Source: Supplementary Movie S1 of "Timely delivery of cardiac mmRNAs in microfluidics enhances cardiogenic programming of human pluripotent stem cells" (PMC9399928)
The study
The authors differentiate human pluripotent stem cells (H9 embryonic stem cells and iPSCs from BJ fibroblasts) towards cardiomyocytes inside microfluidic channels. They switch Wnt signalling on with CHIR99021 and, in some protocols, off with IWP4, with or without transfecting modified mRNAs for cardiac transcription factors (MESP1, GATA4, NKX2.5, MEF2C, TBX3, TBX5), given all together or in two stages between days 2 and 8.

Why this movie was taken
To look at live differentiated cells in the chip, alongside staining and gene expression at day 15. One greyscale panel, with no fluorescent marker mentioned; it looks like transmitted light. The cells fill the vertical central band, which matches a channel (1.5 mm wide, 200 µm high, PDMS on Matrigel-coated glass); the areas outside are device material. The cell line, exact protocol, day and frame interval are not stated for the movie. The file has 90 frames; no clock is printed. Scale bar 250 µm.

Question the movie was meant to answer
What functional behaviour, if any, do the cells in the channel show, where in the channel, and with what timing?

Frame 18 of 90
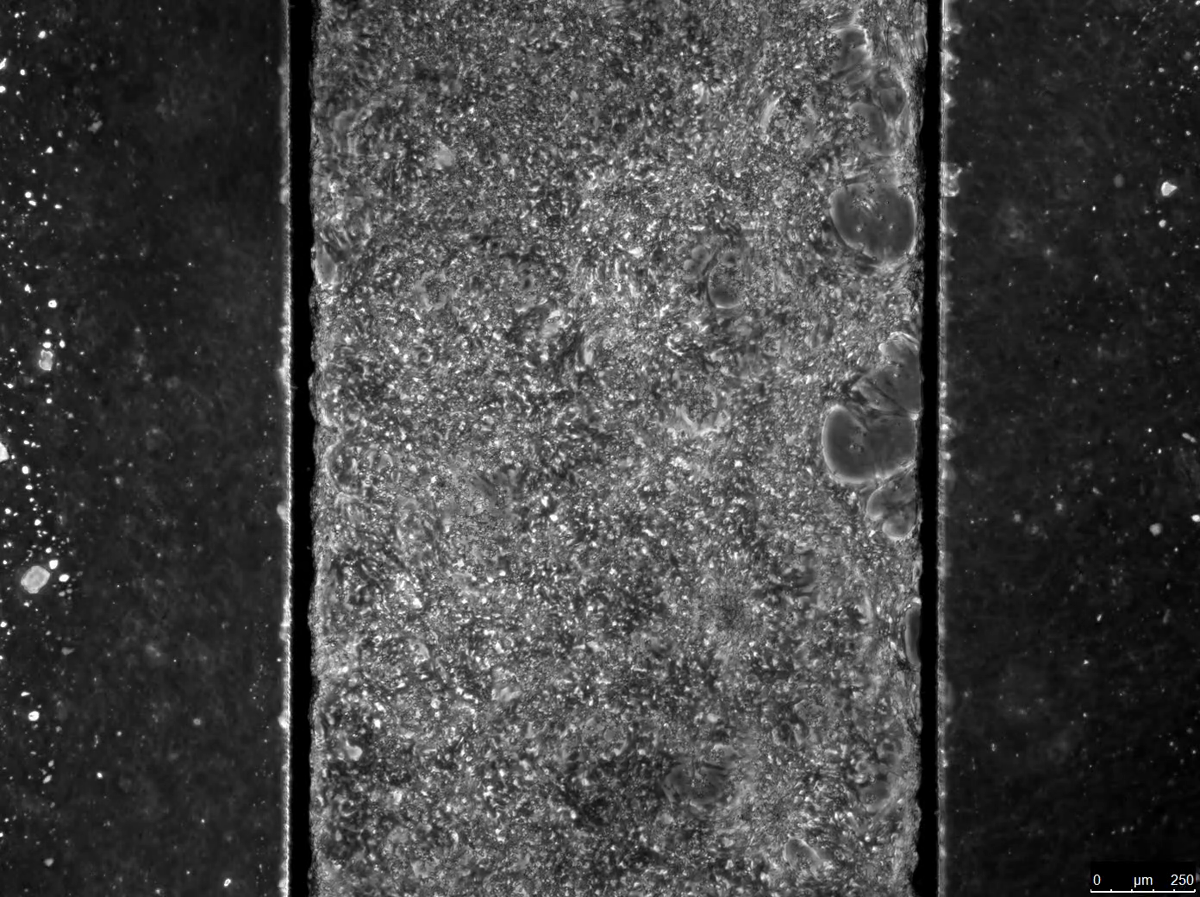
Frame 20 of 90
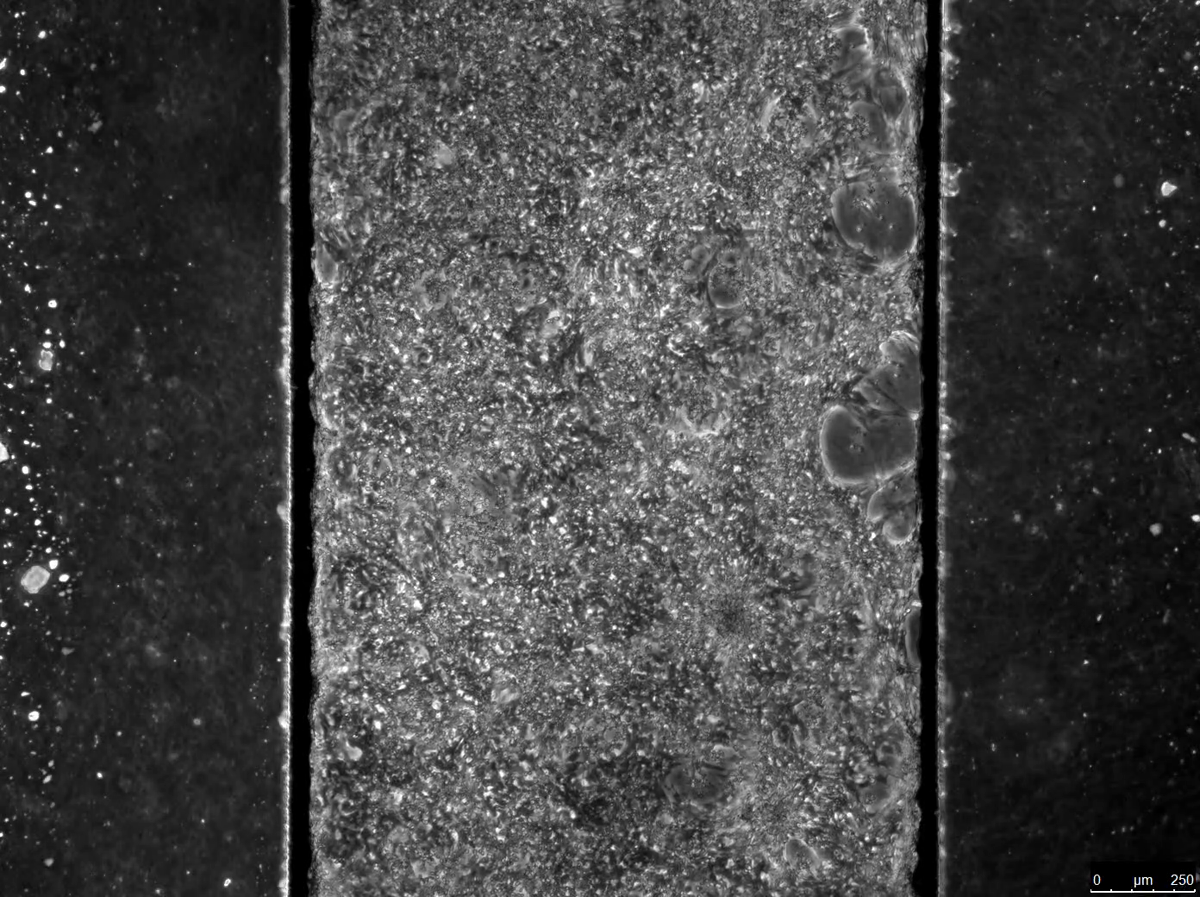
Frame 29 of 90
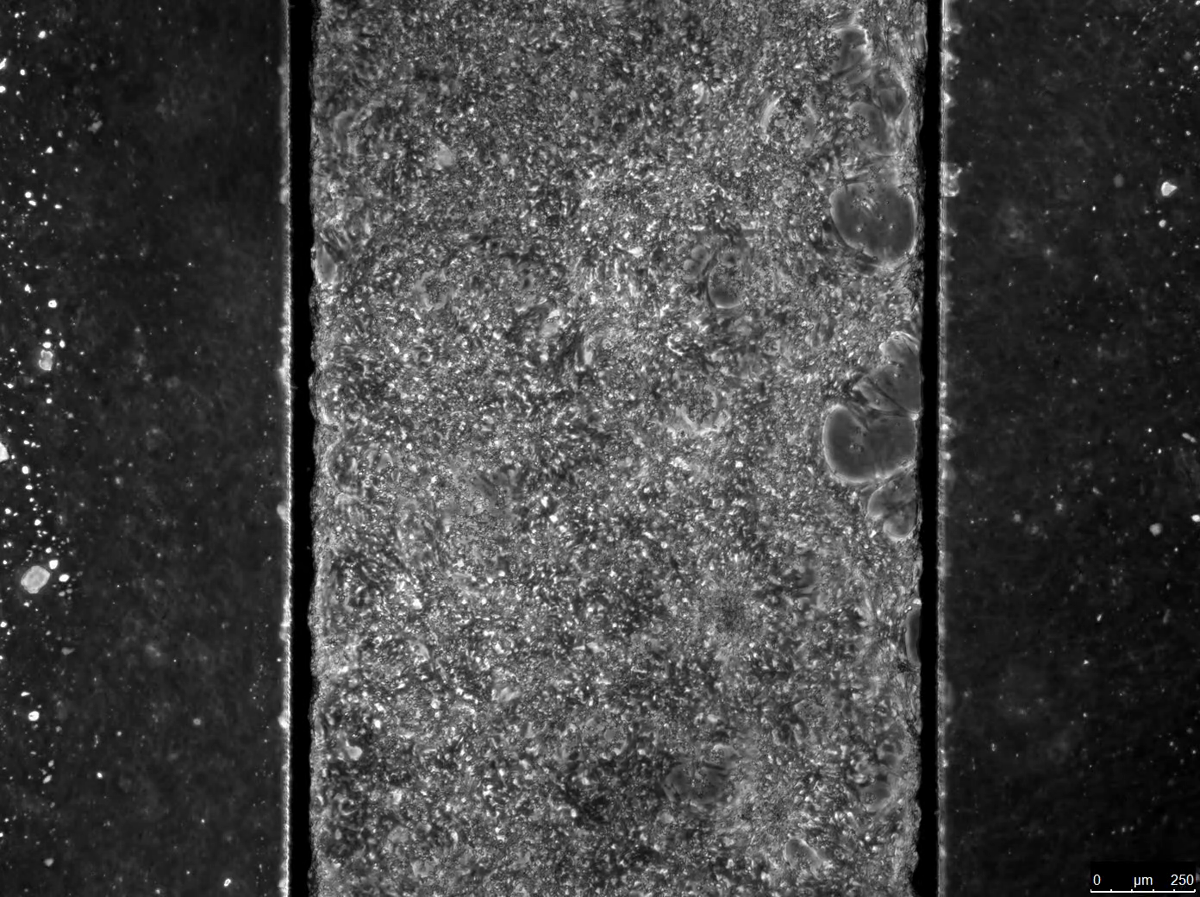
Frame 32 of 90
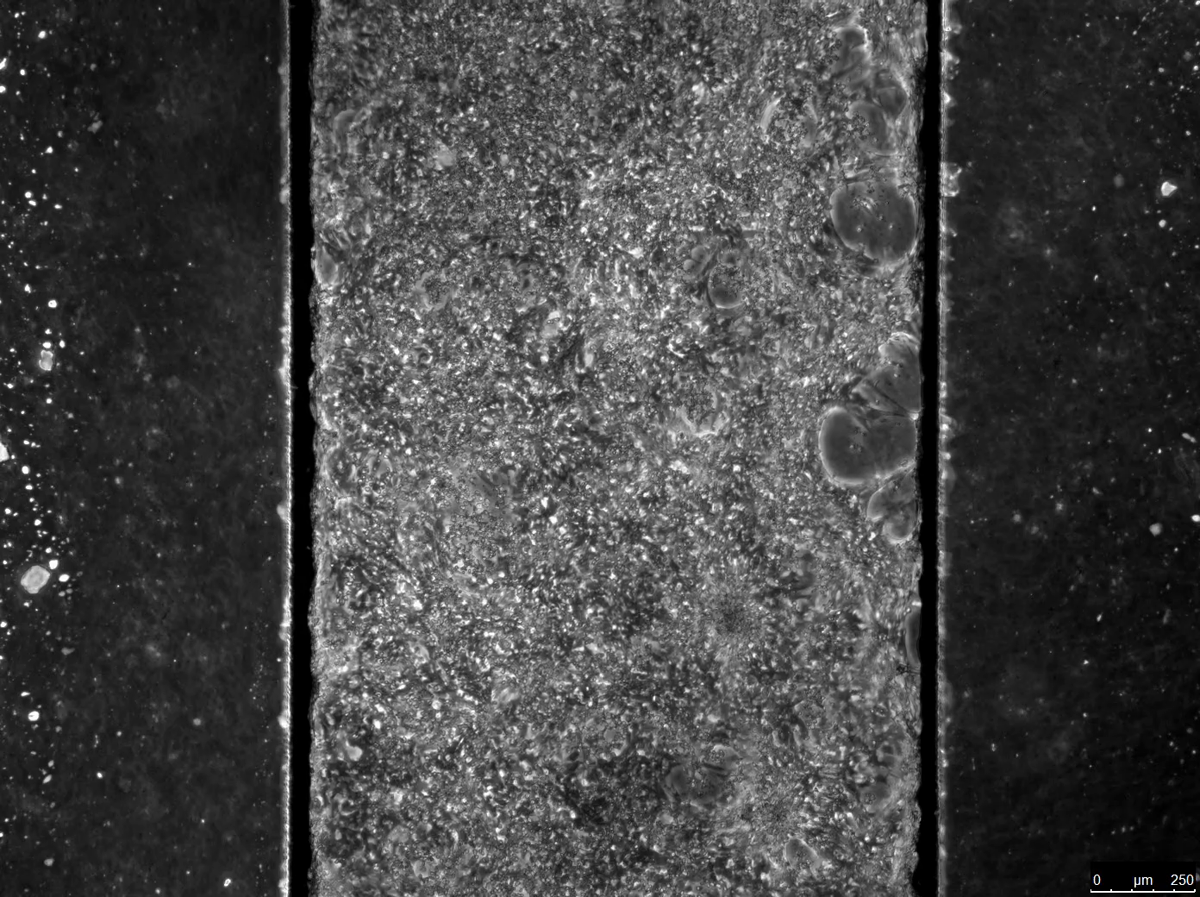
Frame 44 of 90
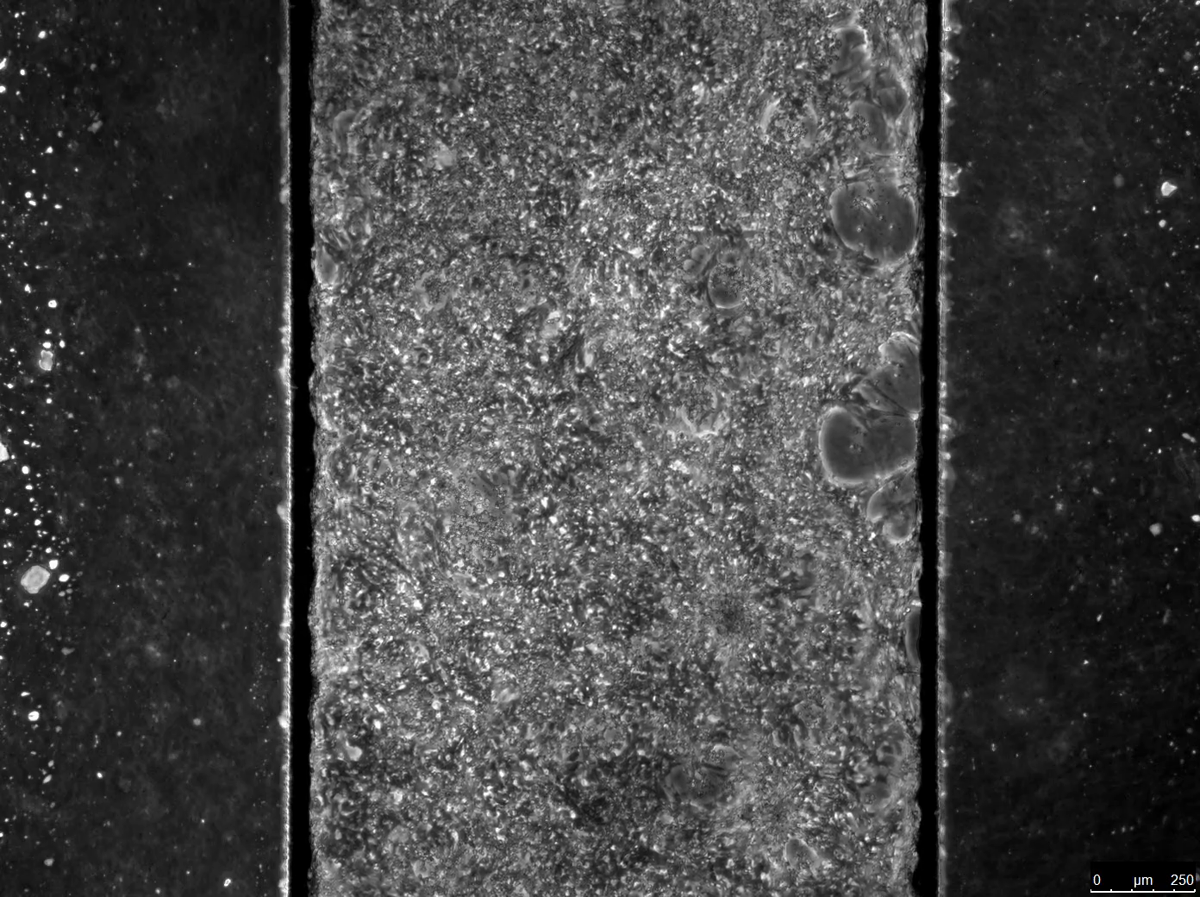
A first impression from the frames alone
Each passing wave first pushes tissue away from its source, opposite to a simple travelling contraction. Seen and tracked in the notes: as each wave passes, tissue first shifts about 2-6 µm in the direction of travel. About three frames later it shifts back past its quiet position, then settles. During the altered phase patches are on average up to about 1% longer, and tissue just ahead of the front is slightly compressed. Simple mechanics: a contracting zone advancing through an attached sheet should first pull the tissue ahead back towards the source. Playing the movie backwards would not fix this, because both wave direction and order of shifts would flip. Inference: the brief phase could be release in a sheet that is contracted for most of the cycle, or shortening in a deeper layer could displace or tilt the imaged surface. Alternatively the backward shift and slow settling could be the real contraction, with the forward shift an unexplained precursor. If real, the quiet phase is not diastole.

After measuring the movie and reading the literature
Beating wave nudges heart-cell sheet forward first
In one sheet of stem-cell-derived heart cells on a chip, each passing beat first moves most of the tissue a few micrometres in the direction the beat travels and then back past its resting place, the opposite of what an evenly contracting attached sheet should do, and the cause could not be tested from this movie.

Limits first. There is one movie, with no stated frame interval, calcium, force or depth, so the cause of the motion is untested. The model test I could run came out against the simple form of my preferred explanation.

What is seen: the sheet beats about once every 11.8 frames, and each beat sweeps from the bottom of the frame to the top. I tracked 805 patches and compared their first movement with the local travel direction, taken from a timing map that ignores the sign of motion. In 4086 of 4640 decided patch-beats (88%), over six of six beats, tissue first moved with the wave, typically 2.6-2.8 µm, then back past rest about three frames later; 554 went the other way. It holds throughout the bottom third, and is weakest in the top third (50-86%). The overshoot is nearly missing at the bottom edge.

On average the front is compressed (-0.23% in area), then lengthened (+0.36%), then compressed again (-0.29%). This is an average: only 340 of 735 patches were both compressed at onset and lengthened after, and averaged over the event only 360 of 735 gained area, so there is no net lengthening. Drift and refocusing look unlikely.

The first reader's mechanical argument holds in models. Uniform contractile sheets gave 0% forward-first motion and extensile ones 100%, in one and two dimensions. Random uneven contractility or fibre direction reached 85% forward-first in 4 of 1440 two-dimensional sheets and never matched both sign and order; one-dimensional sheets did so in up to 12%.

The further reading, that the quiet phase is not diastole, is not supported. The motion has a fast start, slower settling and a long flat rest, like a twitch. Release from tonic contraction stays possible.

I still place uneven contraction on stiff glass first, at about 30%, because the strain map is fixed from beat to beat (correlation 0.89-0.95) and because cells on rigid substrates are known to stretch and yield to their neighbours, which my elastic models leave out. Shortening in a layer other than the one imaged is close behind at about 28%.

The source paper cites the movie only as contractile functionality. None of its five figures or two supplementary figures plots motion. The nearest paper opened, PMC9299844, reports multiphasic motion on rigid substrates; the tie between sign of motion and wave direction is what is left. Calcium imaging with strain maps at several depths would settle it.

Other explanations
1. The shortening layer is not the imaged layer (thick or multilayer tissue). For: travelling area gain of +0.36% in the imaged plane. Against: fine and coarse features move identically, sharpness changes by at most 1.5%, event-mean area gain in only 49% of patches, and bending by a bulge would need tens of µm of height change (rough estimate, inference). Not testable without depth. About 28%.
2. Brief release in a sheet contracted for most of the cycle; quiet phase not diastole. For: in uniform attached elastic sheets, forward-then-back means tension falls as the wave passes; extensile models give 100% forward-first, contractile 0%. Against: twitch-like kinetics with about 2 frames up, slower settling and a long flat rest. No force or calcium. About 12%.
3. Peristaltic squeezing by shortening across the channel. Against: across-channel strain is zero or positive during the forward shift. About 5%.
4. The backward phase is the real contraction, the forward phase a passive precursor. Against: forward motion is larger and comes first, with only 0.04 px one frame before onset. About 8%.
5. Timing artefact (reversed playback, stroboscopic sampling, rolling shutter). Reversal keeps the sign (inference); wave timing is not linear in image row. Frame interval unstated, so not fully excluded. About 7%.
About 10% unassigned.

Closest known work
Nearest: PMC9299844 (opened at passages). hiPSC-CM monolayers on glass or plastic show multiphasic motion; a model explains it by weaker cells being stretched by stronger neighbours. Same: rigid substrate, multiphasic motion, passive stretch. Differs: local, patchy variation; in the passages read the sign of motion is not related to a travelling wave. Left as new: a mostly one-signed forward-then-back motion tied to wave direction, in one sheet.
PMC7511828 (opened at passages): motion vectors with field potentials; contraction order need not follow excitation, and a central region 'may be passively stretched'. No forward-then-back sequence in the passages read.
PMC12143780 (opened at passages): an extending wave ahead of contraction in frog skeletal muscle, driven by shortening behind it; here the front is compressed first.
PMC6895104 (opened at passages): strain mapping of beating cardiomyocytes, both signs; no sign relative to travel in the passages read.
PMC13507329 (search abstract only): contracting viscoelastic cell layer on an elastic foundation, similar to my models.

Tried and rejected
Device drift (0.0 px, weak test), focus change and opposite motion of blurred versus sharp features: none found. Uniform contractile sheet: 0% forward-first in 1D and 2D. Random unevenness or random fibre direction in elastic sheets: almost never enough. Across-channel squeezing: wrong strain sign. Finer strain window: still mixed signs, small net lengthening at +2 to +3 frames. Net lengthening over the whole event: not found. Not tried: models with yielding cells, uneven adhesion or depth; cyst area.

